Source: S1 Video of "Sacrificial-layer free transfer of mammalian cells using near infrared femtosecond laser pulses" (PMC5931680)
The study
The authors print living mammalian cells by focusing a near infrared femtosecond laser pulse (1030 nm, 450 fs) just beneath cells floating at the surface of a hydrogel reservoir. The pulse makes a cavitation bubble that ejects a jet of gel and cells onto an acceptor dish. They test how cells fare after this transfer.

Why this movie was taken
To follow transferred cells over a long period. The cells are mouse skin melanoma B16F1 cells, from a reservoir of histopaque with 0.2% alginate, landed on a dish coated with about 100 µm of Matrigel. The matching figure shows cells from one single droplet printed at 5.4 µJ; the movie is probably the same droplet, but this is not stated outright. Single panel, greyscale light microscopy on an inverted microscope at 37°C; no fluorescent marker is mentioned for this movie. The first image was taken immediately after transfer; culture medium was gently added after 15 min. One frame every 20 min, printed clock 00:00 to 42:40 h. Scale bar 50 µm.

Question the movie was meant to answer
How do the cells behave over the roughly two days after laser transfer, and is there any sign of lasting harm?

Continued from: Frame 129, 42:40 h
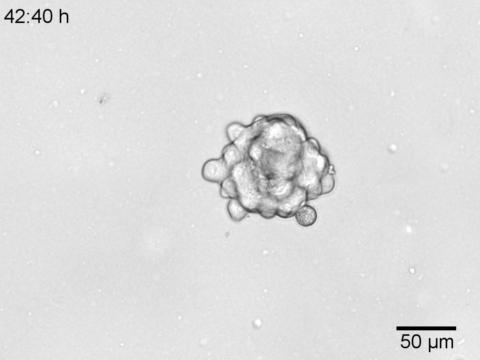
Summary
B16F1 melanoma cells recover from the jet by restoring their cortex, then using actin protrusions, actomyosin contraction and cell–cell adhesion to assemble. About 17 round cells land at 00:00, beside a few lysed remains. Blebs smooth out by 00:20, one cell very probably divides by 00:40, and the first convincing lamellipodium-like sheet appears by 03:00. By 04:20 previously isolated cells are polarised and send out thin processes. Cells then join, contract and pull together into one aggregate by 11:20. A particle in the gel well outside the group is drawn about 27 µm inward from 01:00 to 11:20, so the cells probably pull on the Matrigel as well as on each other. Adhesion and cortical tension round the aggregate into a compact spheroid of about 52 × 55 µm by 16:40.

From about 19:20 surface cells loosen, and the aggregate enlarges while cells alternately spread, round up and repack. The particle eases back by 22:00, is drawn in about 36 µm more between 25:40 and 35:20 as fibres and a broad flap extend, then recoils about 11 µm by the end. Further division candidates at 11:40–12:00, 32:00 and 36:20–37:00 show a waist or notch, and 40:20–42:20 shows rounding and replacement; none resolves chromosomes. At 42:40 the many-layered mass spans about 111 × 90 µm, lobes included. One rounded cell, free since about 21:40 and increasingly granular, is probably failing.

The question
The movie answers this partly. Recovery of adhesion, contractility and motility is clear: cells are round at 00:00, polarised at 04:20, gathered by 11:20 and still remodelling at 42:40. Proliferation is very likely. The 00:20–00:40 event conserves volume, but that cell was probably committed to mitosis before the pulse; the later candidates matter more for cycling after transfer. The landed cells' volume, about 43,000 µm³, would cover the final area only as a 6 µm layer, far thinner than the overlapping rounded cells seen, so the mass has very probably grown. Overlap still prevents counting. Visible harm is limited to early lysis at 00:00, possibly predating the pulse, and the one sphere that never spreads or divides after leaving the aggregate. I see no widespread late death. Without untreated cells, a viability marker or other droplets, delayed cycling, DNA damage or subtle lasting harm cannot be excluded.

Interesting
1. Scattered cells gather before expanding, and some approach before visible contact (02:20–03:20). Gathering is certain. The gel particle moves inward during gathering, back out while the spheroid is compact, and in again when protrusions return, which favours traction through Matrigel over simple drift; with one particle this is likely, not proven. Beads throughout the Matrigel, F-actin labels, and myosin or cadherin inhibition would test it.

2. The smooth spheroid later becomes a lobed mass of rounded cells (16:40 to 36:00). The change is clear, its cause is not: weaker cadherin adhesion, altered cortical tension, mitotic rounding or stress could each contribute. H2B-GFP with a cadherin reporter in 3D imaging would test this, with unprinted aggregates showing whether printing matters.

3. The central pair becomes one smooth sphere without a visible boundary (02:20–04:20) and does not protrude while it can be followed. Fusion or engulfment (entosis) is possible, but stacking or tight compaction is equally plausible, so my confidence is low. Mixing cells with two membrane and cytoplasmic colours before printing, then confocal imaging with a viability dye, would distinguish them.

